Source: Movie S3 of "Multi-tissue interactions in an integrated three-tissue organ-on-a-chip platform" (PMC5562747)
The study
The authors build human liver, heart and lung tissue models, connect them under fluid flow, and test how they respond to drugs, alone and in combination. The cardiac organoids are spheroids of about 1,000 cells, made of cardiomyocytes derived from induced pluripotent stem cells with 10% human primary cardiac fibroblasts.

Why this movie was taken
It is the epinephrine example among videos of different drug conditions; other movies show baseline and propranolol plus epinephrine. Epinephrine is a beta-adrenergic receptor agonist, used at 0.5 µM in the experiments these videos illustrate; the movie's own caption gives no dose. It is a single-panel camera view of one organoid, with no fluorescent marker described. Such videos were processed by software that detects moving pixels to measure beating. No clock or scale bar is visible in the supplied frames, and real frame timing is not stated; about half of the 999 frames are repeats. Whether a liver module was connected is not stated for this movie.

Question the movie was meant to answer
Does the cardiac organoid move or contract in the presence of epinephrine, and if so, how often and how regularly?

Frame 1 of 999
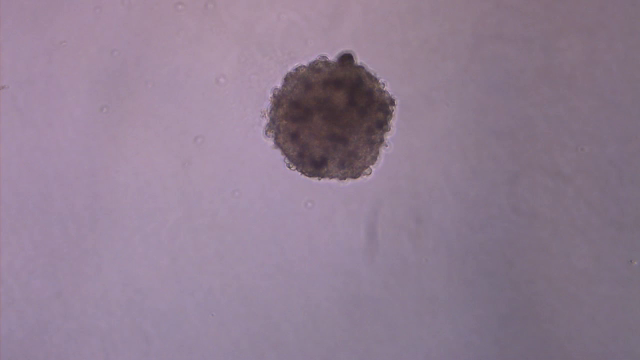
The organoid is a miniature piece of heart muscle, about a thousand cells in which iPSC-derived cardiomyocytes are packed with roughly 10% primary cardiac fibroblasts. In such tissue, spontaneously depolarising cardiomyocytes set the pace and gap junctions carry each action potential to their neighbours. Calcium entry then triggers calcium release from the sarcoplasmic reticulum, and myosin pulls on actin until calcium is pumped back. Fibroblasts supply matrix that helps transmit the force. Epinephrine acts on beta-adrenergic receptors, raising cAMP and activating protein kinase A. In other cardiac preparations this quickens pacemaking, enlarges the calcium transient and speeds relaxation, so the movie asks whether this organoid beats with the drug present, and how often and how regularly.

Here the cells have held together as one compact, nearly round tissue. Its body is dense enough to block much of the transmitted light, with darker patches that probably reflect thicker or denser packing, although dead material inside cannot be excluded. Rounded cells or blebs bulge from the rim, and one dark knob protrudes at the edge; these may be loosely attached or dying cells. A single frame cannot show whether the muscle is contracted or relaxed, so this outline serves only as the reference for detecting beats.

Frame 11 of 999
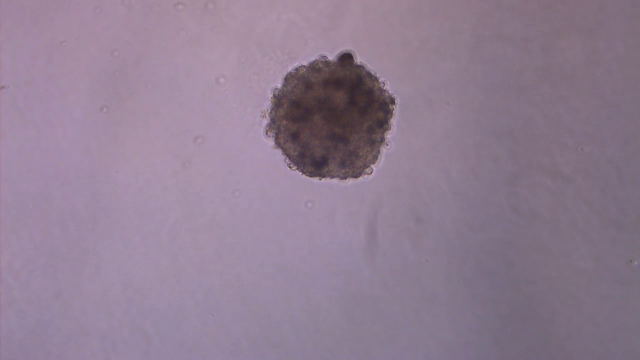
The heart muscle shows no contraction over these ten frames. Its projected area stays constant to within about 0.1%, and the rim, the protruding dark knob and the darker patches inside keep the same spacing. The only change is a very slow creep and slight turn of the whole organoid, by about half a percent of its diameter, which moves every landmark together and so is not muscle shortening. A beat should instead deform the tissue abruptly, because coupled cardiomyocytes shorten almost together and pull on a shared matrix.

The simplest reading is that the tissue is between beats, with cytosolic calcium low and few cross-bridges pulling while pacemaking cells drift toward threshold. Contraction too weak or too deep to move the outline remains possible. A stretch this short says nothing yet about beat rate, regularity or a failed response to epinephrine.

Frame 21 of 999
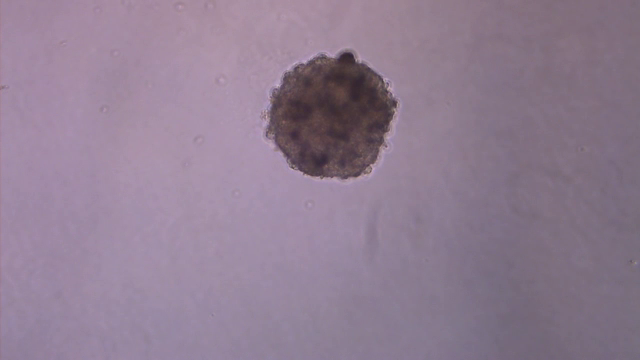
The heart muscle now deforms abruptly: this is the first movement consistent with a beat, and probably its contraction phase. Between frames 15 and 17 the dark patches nearest the knob shift toward it, the flanks on either side of the knob bulge outward so that it sits lower against the tissue, and a flank farther away draws in slightly. Loose particles in the medium stay put, and landmarks inside the tissue move relative to one another, so the tissue changes shape as well as moving as a whole.

The projected outline does not shrink but widens by about 2.4%. Muscle keeps nearly constant volume, so a spheroid that shortens along one axis must spread along others. The simplest reading is that shortening runs partly toward or away from the viewer, flattening the organoid, although tilting could contribute.

About 80% of the widening persists at frame 21, so the cross-bridges are probably still holding and no full cycle is visible. A single transition gives no rate or regularity, nor shows that epinephrine caused it.

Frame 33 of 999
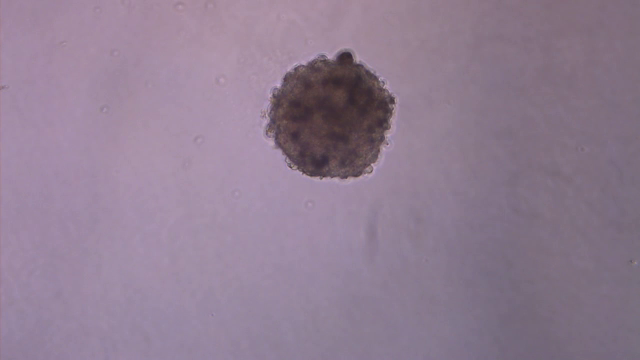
The heart muscle is relaxing. The knob rises clear of the rim again, the flanks that had bulged outward draw back, and the rounded cells along the lower edge become distinct, while particles in the medium stay put. About 90% of the widening is gone by frame 27. The outline then passes slightly below its starting area, by about 0.5% near frames 29 to 31, before settling by about 33 to 35.

The shape changed within two frames but takes about twelve to return, which suggests quick activation followed by slower relaxation. In cardiomyocytes, SERCA and sodium-calcium exchange lower cytosolic calcium, cross-bridges detach, and stretched matrix and sarcomeric titin help restore shape; the small undershoot probably reflects this elastic recoil. The early shape is therefore most likely the relaxed one.

A reversible change of shape makes a beat much more likely than a one-way shift or a rigid rocking, although the whole organoid has also moved very slightly from where it began. One near-complete cycle cannot establish rate or regularity, nor show whether epinephrine sped relaxation.

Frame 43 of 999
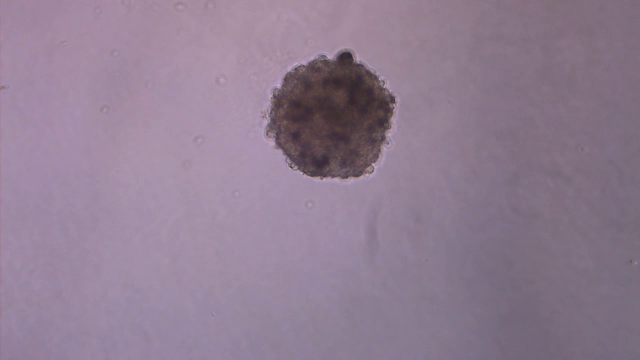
The heart muscle appears to be resting between beats. Its knob stays raised, and the rounded cells along the lower edge and the dark patches inside keep their spacing, apart from a very slight final settling. This is close to the shape before the first deformation, so the tissue has returned to a stable resting form, as expected once cytosolic calcium is low and most cross-bridges have detached.

The earlier deformation lasted more than ten frames, so a similar beat is unlikely to have come and gone unseen here. If that movement was a beat, at least 27 frames have passed since it began without another, which is a lower limit on this cycle but not yet a rate.

Pacemaking cells are probably drifting back toward threshold. In other cardiac preparations, beta-adrenergic cAMP steepens that drift and shortens the pause; without a baseline or real timing, this pause cannot show whether epinephrine did so here.

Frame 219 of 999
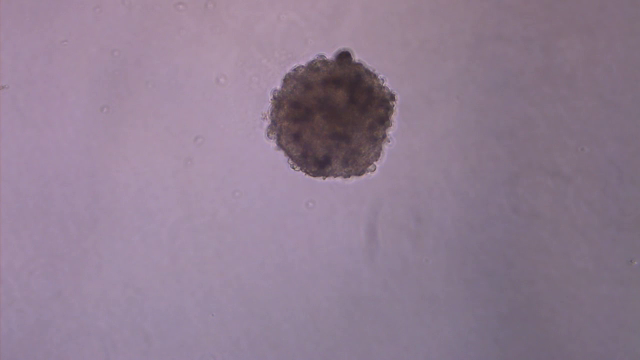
The heart muscle is beating steadily: four full beats occur in this stretch, beginning near frames 55, 97, 137 and 179, so the first movement was indeed a beat. Each repeats the same sequence. The flanks beside the knob bulge outward within about two frames, the outline widens by about 2.4%, half of the widening is gone after about ten frames, and the tissue is back at rest after a slight recoil by about twenty. Recurrence of the same deformation favours a stable activation pattern through coupled cardiomyocytes over random rocking.

The beat beginning near 179 is as large as the others and has relaxed by about frame 193, and the tissue then rests to frame 219. That resting form closely matches frame 43 apart from a turn of between one and two degrees, with no sustained shortening or visible loss of rim cells, so the muscle is probably still clearing calcium fully between beats.

With the first beat near frame 15, successive intervals are 40, 42, 40 and 42 frames, which is regular pacing within the two-frame precision. Without real timing or a baseline, this cannot show that epinephrine raised the rate or hastened relaxation.

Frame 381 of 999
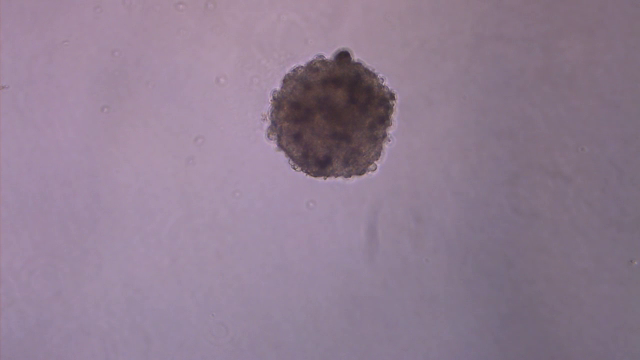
The heart muscle keeps beating at full size from the same resting shape, with four more beats beginning near frames 221, 263, 307 and 349. At the last of these the dark patches near the knob and the flanks beside it move outward, the outline widens by about 2.6%, and by about frame 363 it is back. The tissue is settled by about 371 and stays near rest to 381. Each beat widens the outline by about 2.2 to 2.6%, with no sign of fading or of alternating strong and weak beats, so calcium release and reuptake are probably much the same from one cycle to the next.

Resting size and rim cells closely match frame 219, apart from a further turn of less than one degree, so there is no visible sustained shortening or tissue loss.

The intervals, counting from the beat near 179, are 42, 42, 44 and 42 frames, which confirms steady pacing through this stretch. Neither a rate per minute nor a specific effect of epinephrine can be established without real timing and a baseline.

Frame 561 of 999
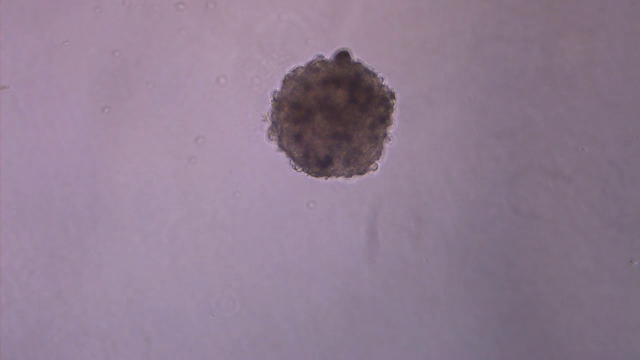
The heart muscle is still beating at full size, with four beats in this stretch, beginning near frames 389, 433, 475 and 521. In the last, the flanks beside the knob bulge outward between 521 and 523, the knob sits closer to the rim and the rounded cells along the lower edge lose definition. The tissue is recovering by 529, recoils slightly near 535, and then stays quiet to 561. Probably calcium release is brief and synchronised by gap junctions, with calcium removal and elastic recoil then restoring shape.

The beats widen the outline by about 2.3 to 2.5%, the same as earlier, so force has not visibly fallen.

The intervals, counting from the beat near 349, are 40, 44, 42 and 46 frames. The last is the longest so far, a first hint of slowing, but one interval is within ordinary beat-to-beat variation. No extra beat appears in the 40 frames after the last onset. The unchanged resting outline suggests complete relaxation and intact tissue, but epinephrine's contribution still needs a baseline.

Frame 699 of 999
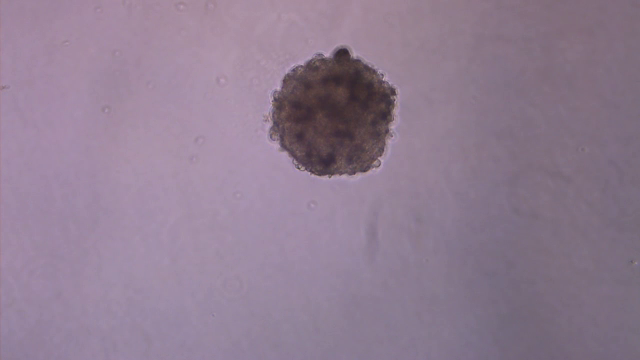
The heart muscle is still beating at full size but slightly more slowly. Three beats begin near frames 565, 609 and 653, at intervals of 44 frames each. In the last, frame 657 is close to the peak of contraction, with the flanks bulging around the knob and the rounded cells along the lower edge blurred. By 662 the tissue is part-way relaxed, by about 667 to 673 the knob stands clear, and it then rests to 699. Probably calcium has been cleared and pacemaking cells are drifting toward threshold.

At 699, 46 frames after the last onset, the next contraction has still not become visible. Intervals that were mostly 40 to 44 frames earlier are therefore now 44 or more, a mild lengthening rather than a dropped beat. It could reflect cooling, a fading drug response or ordinary pacemaker variation, and nothing here separates these.

From about frame 609 the whole organoid also begins to creep through the medium, moving by about 2% of its diameter and turning one to two degrees, while most loose particles stay nearly still. Much of this shift comes in small steps around each beat. The tissue keeps its size and rim cells, with no visible sustained shortening.

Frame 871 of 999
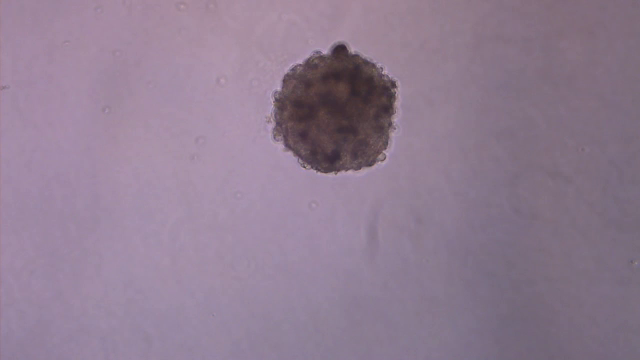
The heart muscle is still beating while the whole organoid changes position. Four beats fall in this stretch, beginning near frames 700, 745, 789 and 837. The last begins between 837 and 839: the flanks beside the knob edge outward with the dark patches near them, the outline widens by about 2.4%, as in the earliest beats, and both ease back by about 851 before a slight recoil. The muscle then rests to 871. Contraction therefore still relaxes fully, with no visible tissue loss, so calcium removal probably remains effective.

Between frames 699 and 829 the organoid turned by about 2.5 degrees and moved by nearly 3% of its diameter, while most loose particles stayed nearly in place and its knob, rim cells and dark patches kept their spacing. That is a rigid movement, not sustained shortening. It advances in steps around beats and also creeps between them, so repeated beats may be nudging a weakly held tissue, although slow fluid movement could contribute.

The intervals are now about 46, 46, 44 and 48 frames, the longest of the recording so far. The rhythm is still regular, but the slight slowing is real in frames; whether epinephrine's action is fading cannot be told.

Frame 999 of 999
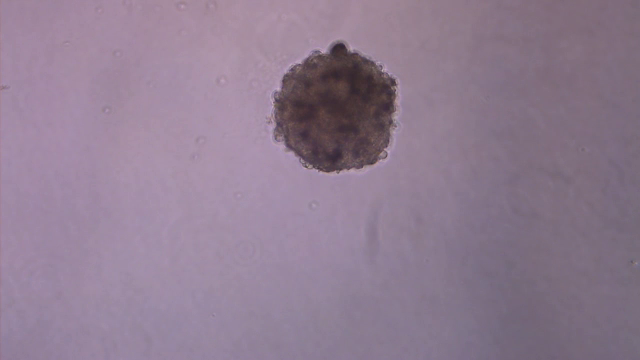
The heart muscle is still beating at full size to the end of the recording, with three beats beginning near frames 881, 923 and 969. In the last, the flanks that moved in earlier beats bulge outward and the dark patches beside them shift within about two frames. Both draw back by about 983 and the shape then holds to 999. Each beat widens the outline by about 2.4 to 2.5% and recovers as before, so probably the same coupled cardiomyocytes still contract together and then clear their calcium.

The resting outline, knob and rim cells closely match frame 871, apart from a further turn of about one degree and a very small shift of the whole organoid, with no sustained shortening or visible tissue loss. That movement is smaller than over a similar stretch before frame 829, so the organoid is settling into its new position.

The intervals are 44, 42 and 46 frames, with no missed or extra beat. The organoid therefore contracts regularly with epinephrine present, and its rhythm has not kept lengthening here. A rate per minute needs real timing, and a drug effect needs matched baseline and propranolol recordings.

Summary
The organoid works as one small, electrically coupled muscle. In such tissue, pacemaking cardiomyocytes trigger calcium release, gap junctions spread the signal, and a shared matrix carries the force. After resting until about frame 15, the tissue contracts 23 times, with no beat missed or added. Each beat is an abrupt change within about two frames: the flanks beside the knob bulge outward, dark patches inside shift toward the knob, a farther flank draws in, and the projected outline widens by 2.2 to 2.6%. Half of this is gone after about ten frames, and a slight recoil precedes rest. Widening rather than shrinking fits muscle of nearly constant volume that shortens partly along the line of sight. Beat size does not fade. Intervals average about 42 frames over the first half and 45 over the second. The organoid also turns throughout, by about ten degrees in total, and from about frame 609 it shifts through the medium, while keeping its resting size and rim cells.

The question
Yes: the organoid contracts with epinephrine present, 23 times in 999 frames. Beating is regular, one beat every 43 frames on average, with intervals of 40 to 48 frames, a variation of about 5%, and no pauses or clusters of extra beats. The file's real timing is unstated. In a study using the same organoid recipe, 500 nM epinephrine recordings averaged 23 beats in 33 seconds, 41.8 per minute against 30 at baseline [PMC5618030]. Here 999 frames at 30 per second would also last 33 seconds, so the rate is probably near 41 per minute. In the companion movies the average interval is about 75 frames at baseline, 82 with propranolol and epinephrine, and 58 with metabolised propranolol and epinephrine. If all share one frame rate, this order fits beta-adrenergic speeding that propranolol blocks and metabolised propranolol blocks less. These are visibly different organoids, one per condition, so a drug effect is supported but not proven. Contraction at half height lasts roughly 12 to 15 frames here and about 13 at baseline, so the faster rhythm goes mainly with a shorter rest, and quicker relaxation is not shown.

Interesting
1. The rhythm slows by about 7% between the first and second halves, with no loss of beat size. This could reflect cooling, beta-receptor desensitisation, loss of active epinephrine or ordinary pacemaker drift. Similar organoids were returned to the incubator between recordings because cooling can impair beating [PMC5932352]. I am fairly sure of the longer intervals in frames but not of the cause. Time-stamped recording at controlled temperature, with vehicle controls and fresh drug added later, would test this.

2. The same regions move on every beat, and the outline widens unevenly. Contractile cells may be unevenly distributed, or activation may follow a stable route. I am sure of the pattern but unsure of its cause. Side-view or volumetric imaging would show whether the tissue flattens along the line of sight, and calcium or voltage imaging, followed by troponin and fibroblast staining, would test the rest.

3. The organoid turns and moves by about 7% of its diameter, while most loose particles stay nearly fixed. After about frame 609 much of the shift comes in steps around beats, but some continues between them. Asymmetric contractions may ratchet a weakly held tissue, although flow could contribute. I am sure of the movement but only tentative about its cause. Stopping flow, or blocking contraction with blebbistatin, would separate these.

